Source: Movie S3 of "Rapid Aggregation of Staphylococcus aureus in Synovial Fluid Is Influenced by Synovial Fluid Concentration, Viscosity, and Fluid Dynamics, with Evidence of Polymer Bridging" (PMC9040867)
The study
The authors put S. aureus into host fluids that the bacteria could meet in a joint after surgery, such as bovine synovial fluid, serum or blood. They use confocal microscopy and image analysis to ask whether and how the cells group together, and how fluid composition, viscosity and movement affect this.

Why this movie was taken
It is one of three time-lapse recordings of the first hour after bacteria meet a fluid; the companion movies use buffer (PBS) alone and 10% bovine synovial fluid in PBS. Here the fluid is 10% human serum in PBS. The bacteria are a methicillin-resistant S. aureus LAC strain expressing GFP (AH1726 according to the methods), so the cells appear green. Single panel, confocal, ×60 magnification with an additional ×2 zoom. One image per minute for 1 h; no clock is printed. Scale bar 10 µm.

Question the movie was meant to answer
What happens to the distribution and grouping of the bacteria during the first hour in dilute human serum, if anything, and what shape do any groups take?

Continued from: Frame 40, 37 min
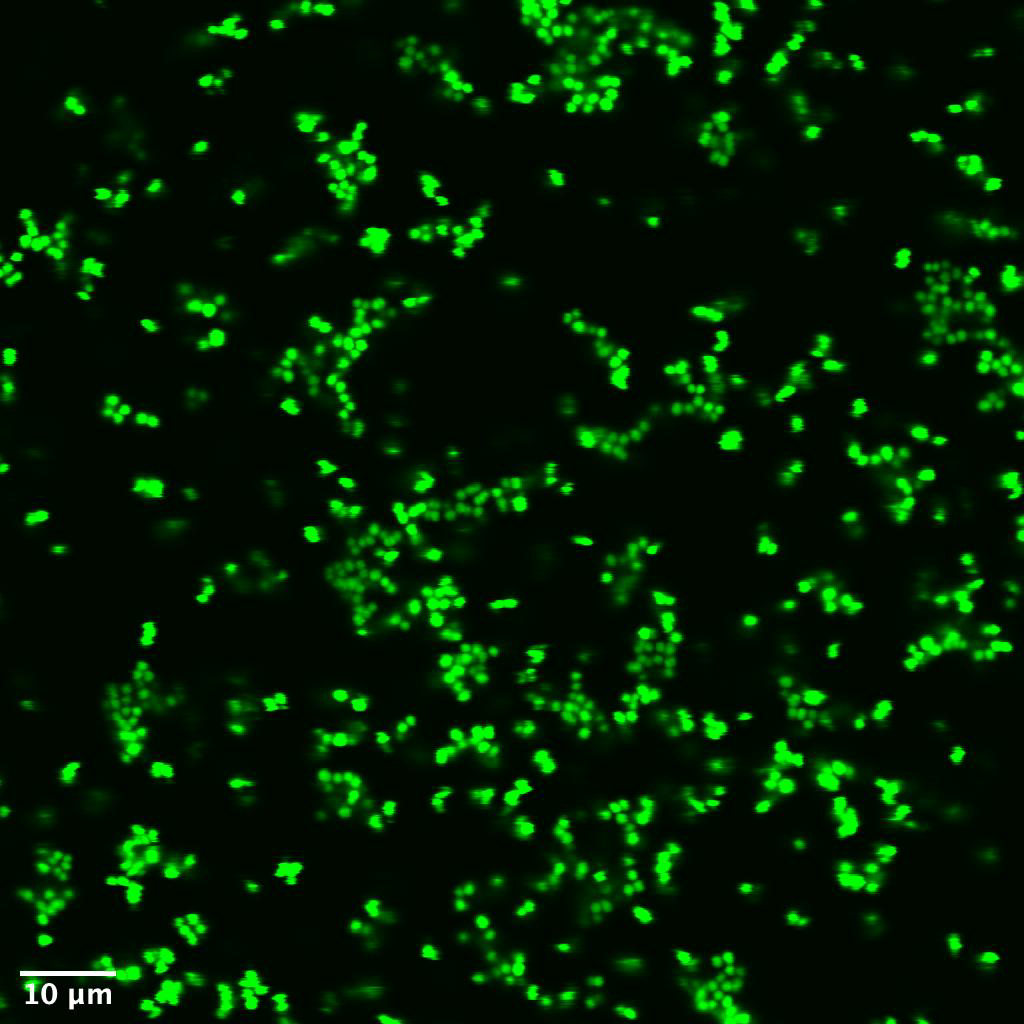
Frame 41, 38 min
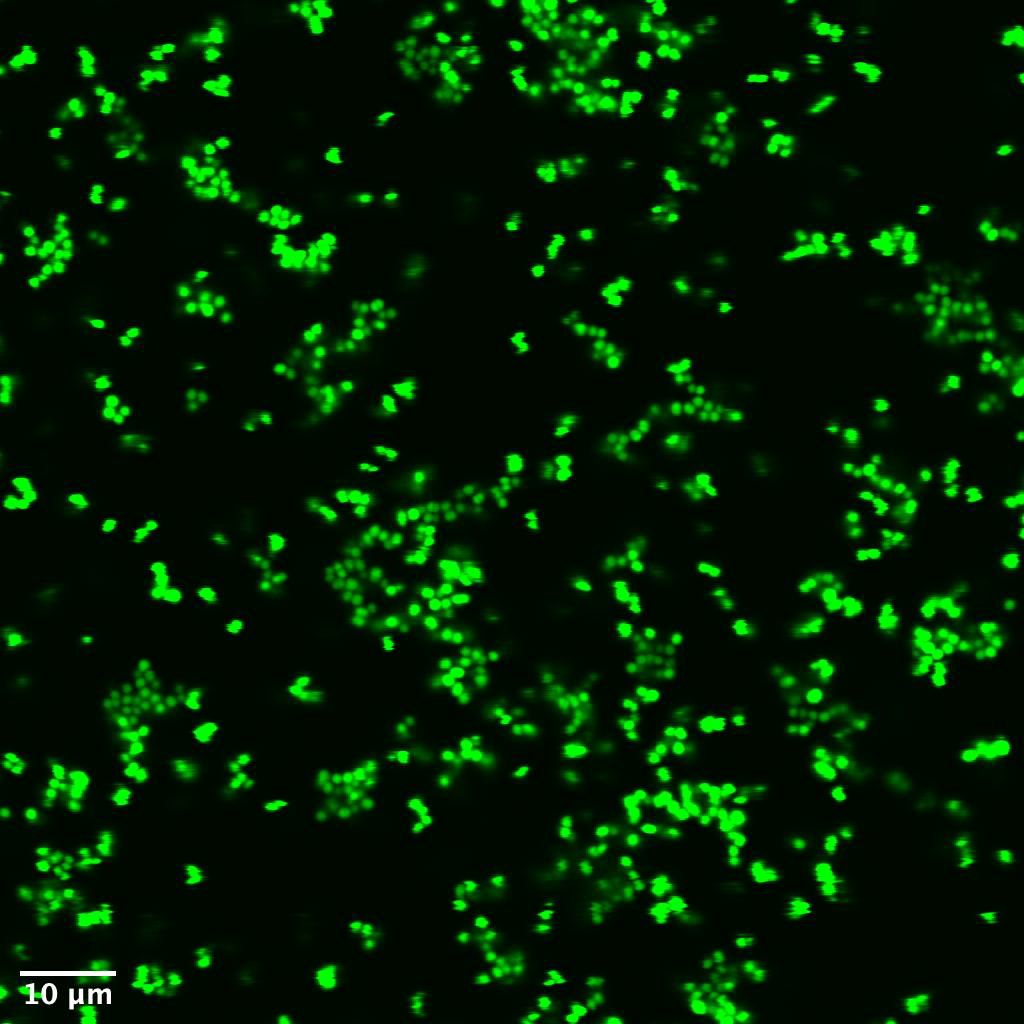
The bacteria are still gaining cells mainly as ready-made clumps. The biggest change is a bright, branched arch of roughly 30 cells that appeared within one minute along the upper edge of the loose lower-right group. Division cannot supply that many cells so quickly. Bright clumps lay about 12 µm upstream a minute earlier, so they probably drifted in and joined; one frame cannot show whether they will stay.

Other arrivals filled gaps: the small group left of the top cluster broadened into a rounded patch, and an open group at lower left of centre filled to about 20 cells. Bright cells joined the clump linking the lower-centre groups, so with the central chain and open patch they now outline a nearly continuous network, larger than random placement of the same pieces would give.

Losses continued too. The group above the open patch lost most of its descending chain. The cluster of about 20 cells above it left its place and a similar cluster now lies about 15 µm downstream, so it was probably carried off whole. The dim cores at right of centre and upper right barely changed, which supports firmer anchoring there than at their edges.

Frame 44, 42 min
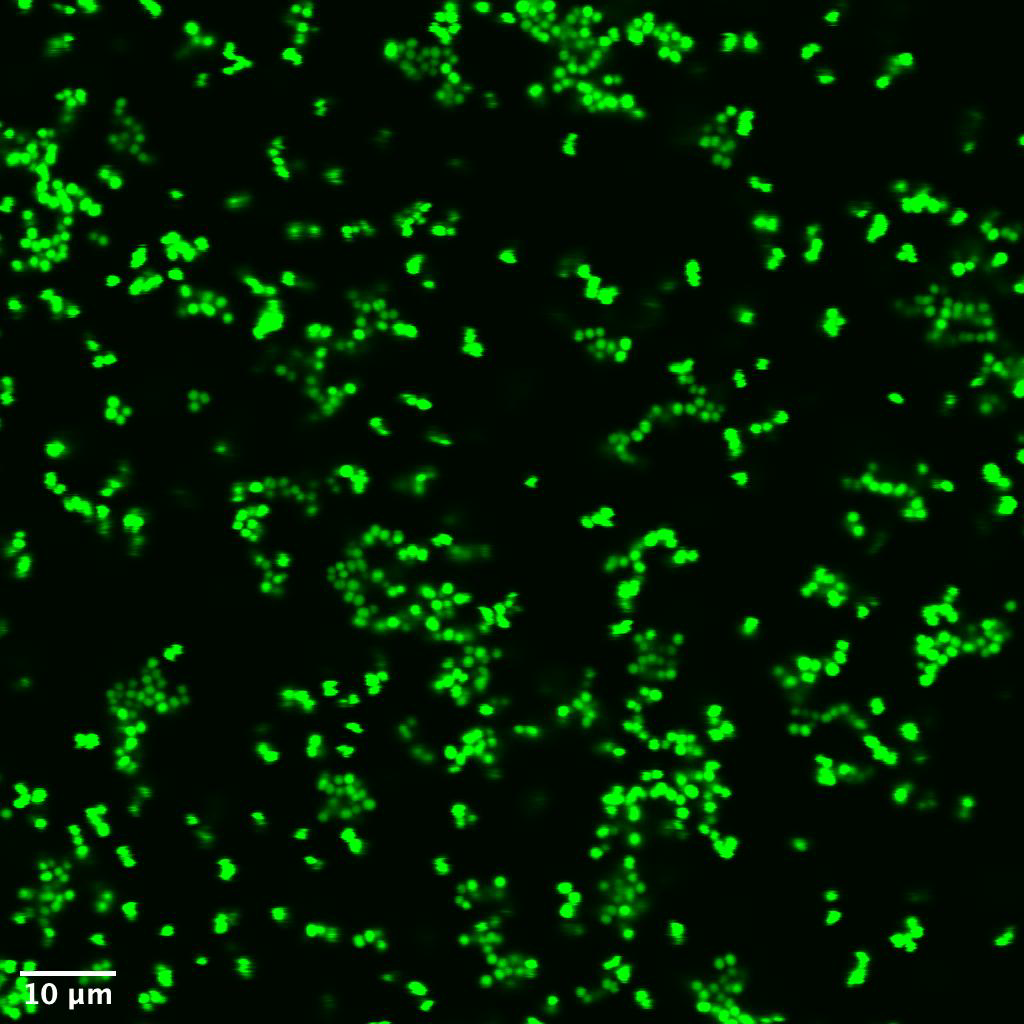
The bacteria now lose an old structure to the drift as well as gaining new pieces. The central chain stayed beside the open patch through 40 minutes. A similarly dim chain then appeared farther from the zigzag at 41 and again at 42, about 10 µm per step and in the direction of the drift, with bright cells at its ends. This is probably the same chain, bent and carried off largely intact. If so, it was not firmly stuck to the glass: its cell-cell bonds outlasted its anchorage, and the nearly continuous network has lost its upper edge.

Drift probably also built the largest new group. The upper-left cluster moved to the dim group beside it by 40 to 41 minutes, then beyond it to the far-left patch, which now joins a branched assembly of roughly 40 cells. The dim group was left bare, so contact alone does not ensure capture.

The lower-right arch was reshaped but kept many cells in an open network.

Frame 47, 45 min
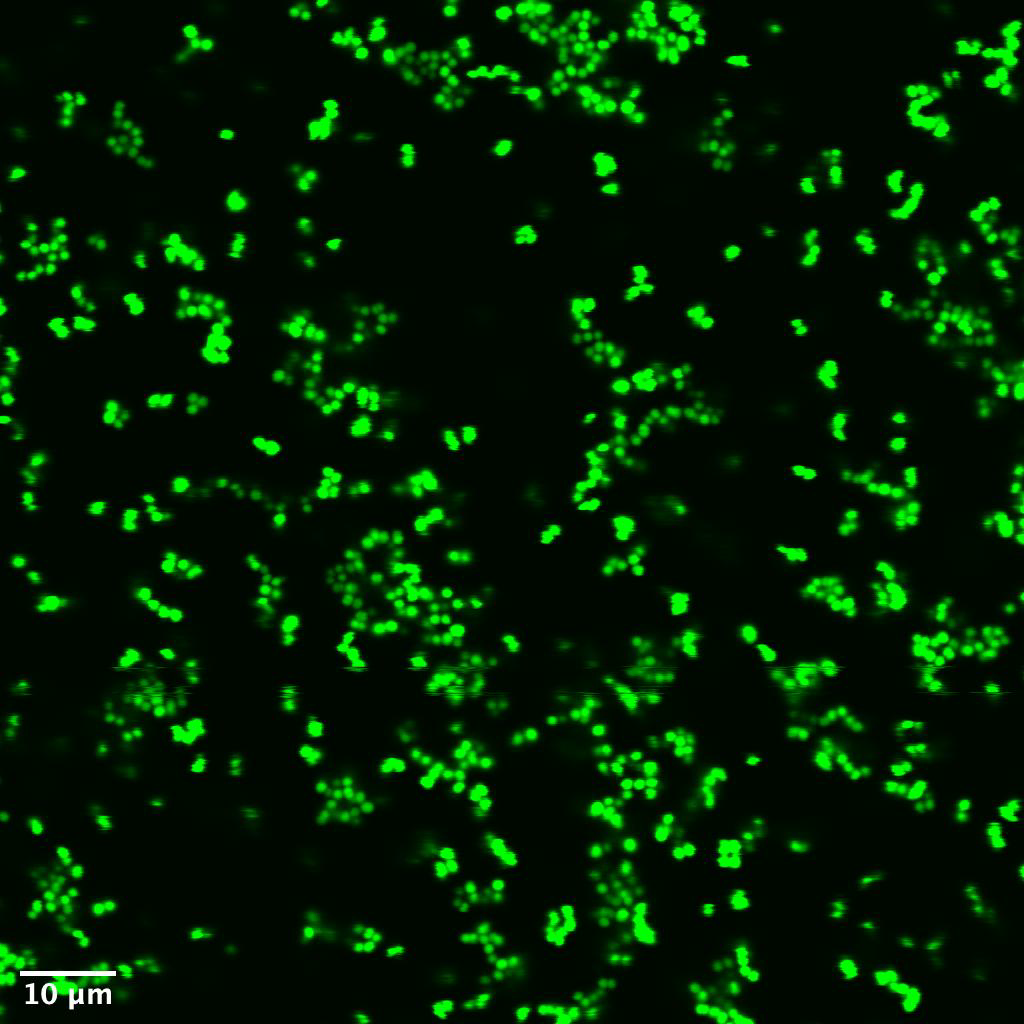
The bacteria keep trading clumps, and anchorage to the glass now looks renewable. The dim chain I described as carried off by flow has stayed near one position since 42 minutes, so it has probably stuck again, or it was a different chain. Bright cells had arrived at its near end and around the small group above it by 45 minutes, and together they outline a broken, branching string about 20 µm long, though the joins are unproven.

Many large gains did not last. The far-left assembly fell from about 40 cells to a patch of roughly 15 by 43 minutes, a crowd beside the open patch at 44 was mostly gone a minute later, and the lower-right network thinned.

A firmer capture occurred at the small patch left of centre: a compact bright clump lay just below it at 43 minutes, touched its lower end at 44 and was still there at 45. Meanwhile the zigzag shed its side clump at 44 minutes, leaving a thin chain, and by 45 a bright tail had attached at its lower end. Growth therefore remains mainly open and branched.

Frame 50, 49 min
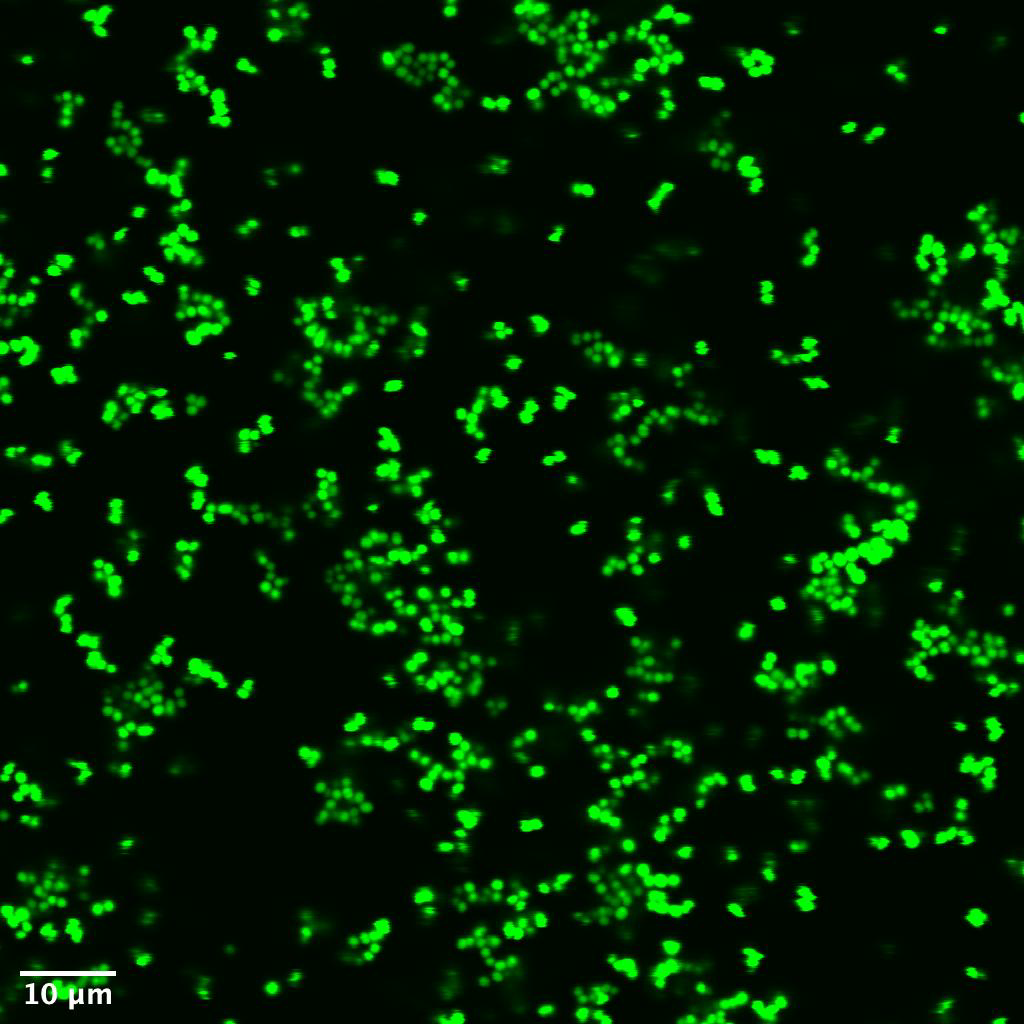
The bacteria are now joining neighbouring anchored groups through captured clumps, and the clearest bridge forms in two steps. Right of centre, a bright clump next to the patch of about a dozen cells was gone by 46 minutes, another sat on that patch by 48, and at 49 bright cells span the gap to the short chain above. Together they make a curved string about 20 µm long, though its last join is seen in only one frame. The two groups probably acted as nearby traps, each needing only a short bridge.

A bright string also appeared below a small upper-left group by 48 minutes and remains, while the group above the open patch closed into a ring by gaining an upper arc. The zigzag shed its bright tail but kept its dim chain. The relocated dim chain bent slightly without drifting away, supporting renewed anchorage.

The compact clump I called a firmer capture no longer projects from its patch; it has left or been absorbed.

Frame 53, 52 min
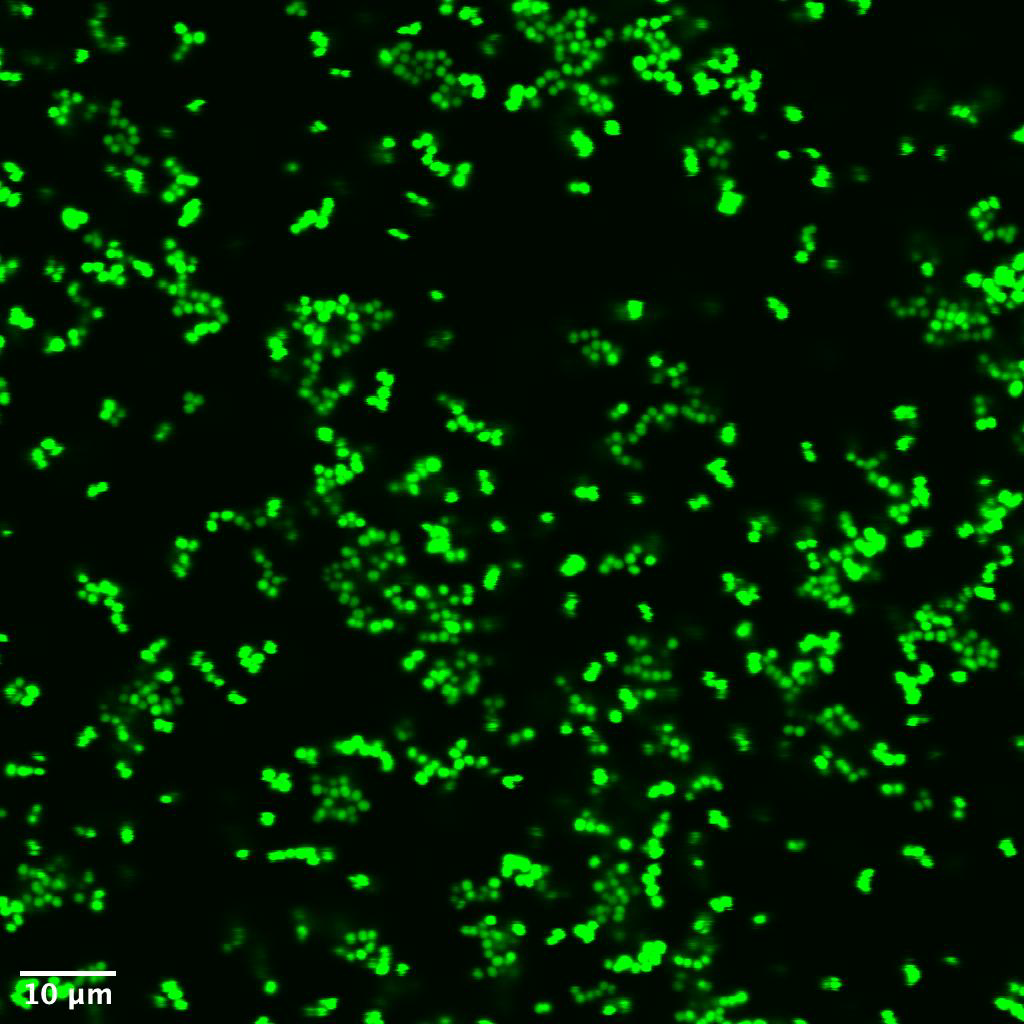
The bacteria are still building bridges between anchored groups, and the one right of centre outlasted its single-frame evidence. Its bright middle changed shape but has stayed beside the patch through 52 minutes, while the chain above still reaches almost to it. Cells probably swing or swap places about a few retained contacts, so the bridge opens without fully breaking.

Left of centre, the small patch joined the clump above it by 51 minutes and remains a slanting string. A bright string of cells arched over the dim patch at lower left of centre by 50 minutes and has stayed close to it. A few cells also line up between the lower arm of the new ring and the open patch below it, but only in this last frame.

At lower centre, a single-file row of bright cells appeared beside a dim patch at 51 minutes and kept its upper part. Losses continue: the large right-hand group shed its inner bright clump by 50 minutes, and a group of about 15 cells below the small left patch was mostly gone. Linkage therefore grows as open strings, not compact balls.

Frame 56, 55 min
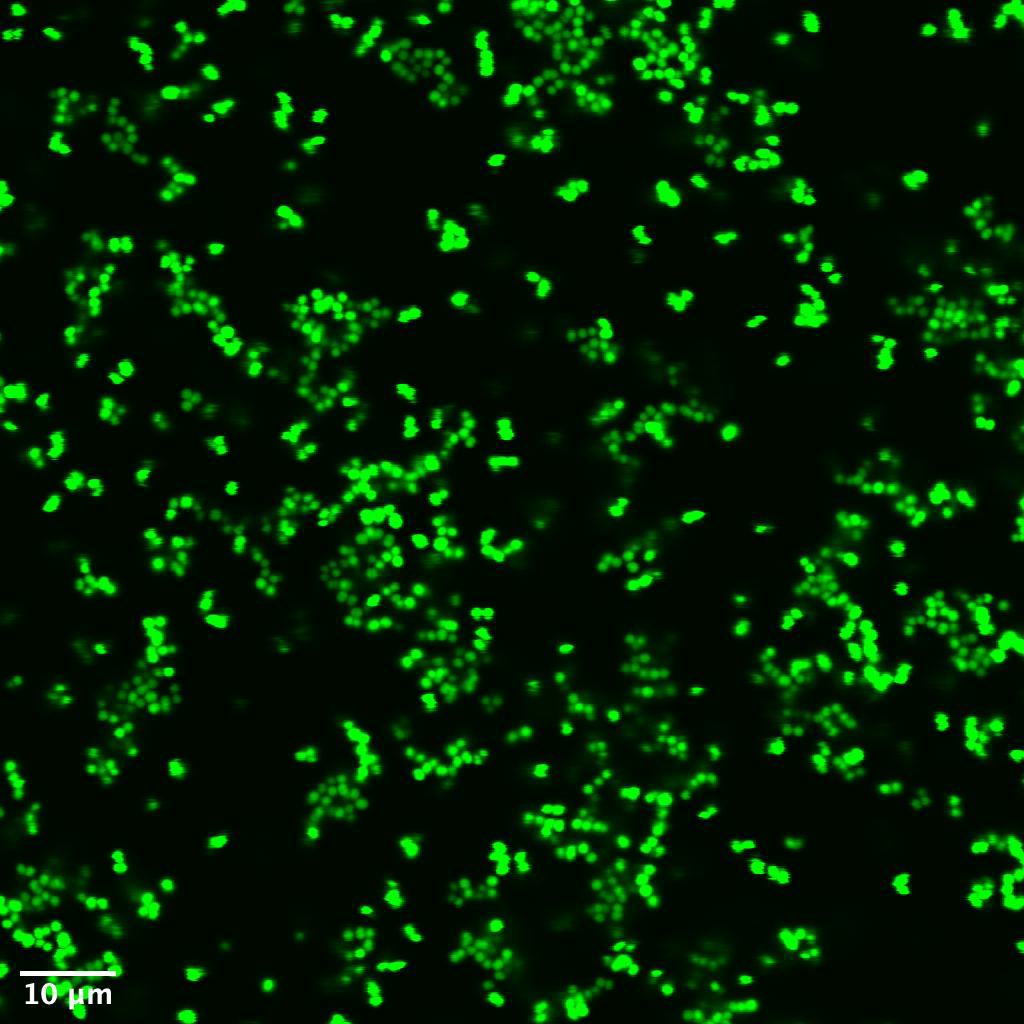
The bacteria keep some captured strings, which seem to pivot on their contacts rather than break away. At lower left of centre, the bright string about 6 µm long that lay across the top of the dim patch is oblique at 54 minutes and upright at 55, while one end stays near the patch's edge. It is probably hinged there by one or a few contacts, although replacement by a similar string is possible. At the patch at lower left, a bright clump leaned off one side at 53 minutes; a string now stands upright above the dim core and has held there since 54. The single-file row at lower centre bent and straightened but persists, and the slanting string left of centre lengthened at its tip.

Right of centre, the bridge lost its bright middle at 54 minutes. A small dim cluster stays between the patch and the chain above, so the line survives only as stepping stones with narrow gaps. From that patch two parallel bright strings now reach toward the group below. Above the open patch, the line toward the ring has reopened, but many cells spread into a broad cap that almost reaches the zigzag. Both of these links appear only in this last frame. Growth remains branched.

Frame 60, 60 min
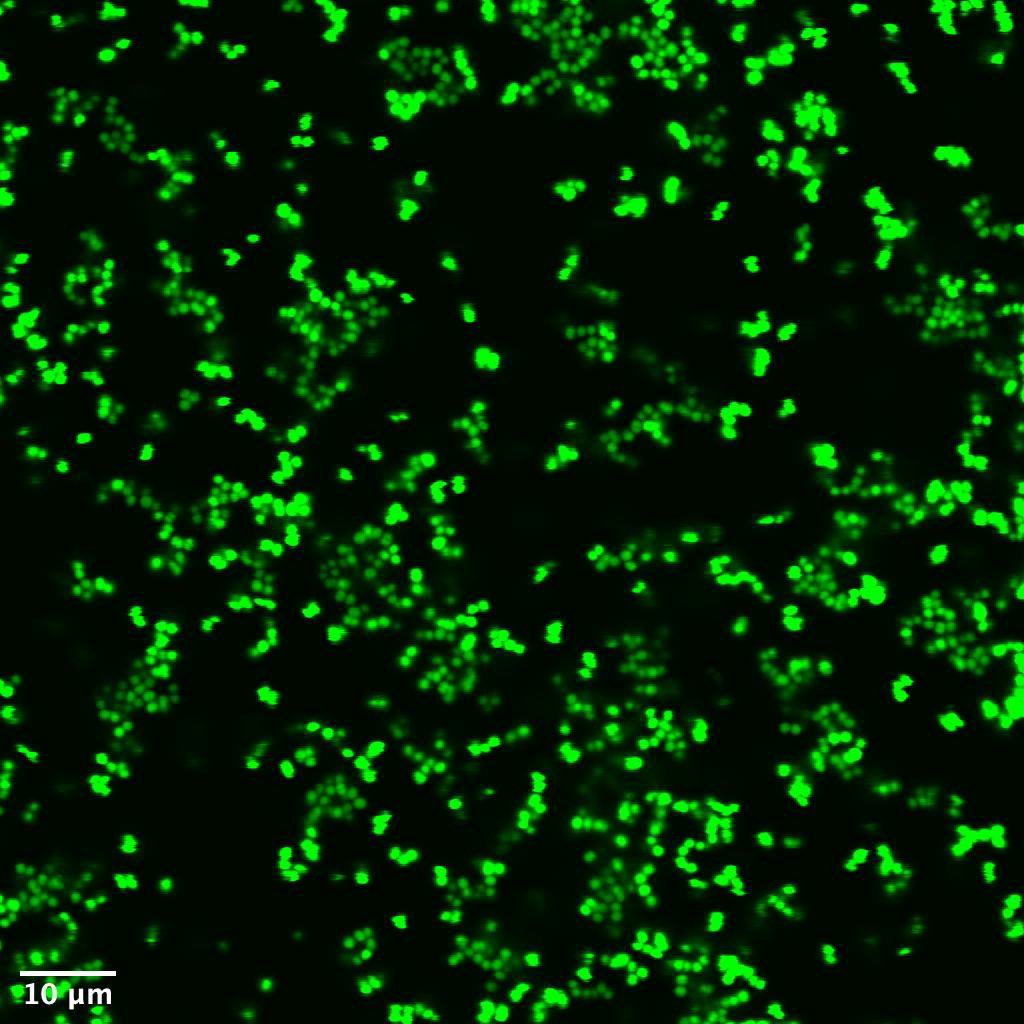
At the end of the hour the bacteria are still aggregating by capture and loss, but more cells are held than before. About a third of the cell area is newly occupied from one image to the next, against two thirds at 8 minutes, and about a quarter has been held for ten images or more. The string at lower left of centre swung back to lie flat at 57 minutes, then oblique and upright again by 59, with one end still near the patch, before most of it was lost at 60; one hinged end would explain this. The two parallel strings toward the right were gone by 57, and the broad cap above the open patch dispersed by 58.

Other captures held. The upright string at lower left has persisted since 54 minutes. Right of centre, the small dim cluster still stands between patch and chain. The dim patch left of the top cluster has kept a bright clump on its lower edge since 58. At lower right, an arched string appeared beside the single-file row at 59 and, though reshaped, now almost touches its top.

Dilute serum therefore accompanies grouping into flat, open, branched aggregates among many singles and small clumps, probably through few, breakable bonds. In the companion PBS movie cells settle at equal or greater density yet stay mostly singles and pairs, so settling and crowding alone do not explain the groups. Those cells also stick to the glass at once, so they had less chance to collide, and neither movie identifies the bridge.

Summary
Non-motile *S. aureus* cells group when Brownian motion, settling or drift brings them together and some contacts hold. At 0 min they were mainly singles, pairs, tetrads and clumps of up to about a dozen. By 8 min some groups held 10 to 30 or more cells, too fast for division, so cells were meeting and sticking or arriving as ready-made clumps. Drift ran in one direction from the first minutes, at about 10 to 15 µm per minute until 24 min and apparently slower later, and carried clumps across the field. By 27 min open networks of roughly 25 to 30 cells had formed. Dim cores, probably attached to the glass, stayed in place while brighter clumps joined and left. One dim chain probably detached intact and settled elsewhere at 41 to 42 min. A bridge between two groups formed at 49 min, then thinned to a broken line by 54. Retention rose: newly occupied cell area fell from two thirds per image at 8 min to about one third at the end. At 60 min branched groups remained among many singles and small clumps. Bonds therefore seem strong enough to capture cells but often too few or weak to keep them.

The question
Mostly yes. The distribution changes: the dispersed population at 0 min becomes loose groups by 8 min, larger networks by 27 and 38 min, and a crowded field of groups, small clumps and singles at 60 min. The groups are mostly flat, gapped patches, chains and branches, with few dense balls; the 49 and 60 min frames show this best.

The companion movies place serum between the other fluids. In PBS, cells settle at equal or higher density but stay mostly singles and pairs: at 60 min about 40% of the cell area lies in groups larger than 8 µm² (roughly five cells or more), against 77% in serum and 92% in synovial fluid. The typical connected piece stays at two or three cells in serum, while it more than doubles in area in synovial fluid. This fits earlier work in which clinical isolates clumped in human serum, but less than in synovial fluid (PMC8557890). So settling alone does not explain the grouping. Near-contacts between groups need caution: they were no commoner than random placement until about 32 min, and clearly exceeded it only at 38 and 45 min. These are single fields, and one focal plane hides height.

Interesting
1. Serum cells stay mobile, whereas PBS cells stick almost at once. Usually under a tenth of the PBS cell area is new in each image, while half or more is in serum until about 38 min. Albumin or plasma coatings reduce *S. aureus* adhesion in other work (PMC7710740), so serum may free cells to collide as well as bridge them. This is a guess, because drift may differ between recordings. Tests: PBS with albumin alone, non-stick glass and controlled flow.

2. Clumps seem to travel intact, and the dim chain probably moved without breaking up. Cell-cell bonds may sometimes outlast glass attachment, so aggregates could spread as units. Confidence is moderate, because minute intervals make identity uncertain. Test: track at one frame per second with two differently labelled populations, which would also separate clumping from division partners.

3. Captured strings bend and swing without general compaction. From 54 to 59 min one string beside a dim patch lay flat, oblique or upright in turn with one end nearly fixed, as if hinged. This could reflect sparse, flexible protein bridges, such as fibronectin or IgG bound by protein A, but that is a guess. Tests: serum depleted of each protein, and mutants lacking protein A or the fibronectin-binding proteins, comparing bond lifetimes and group shape.

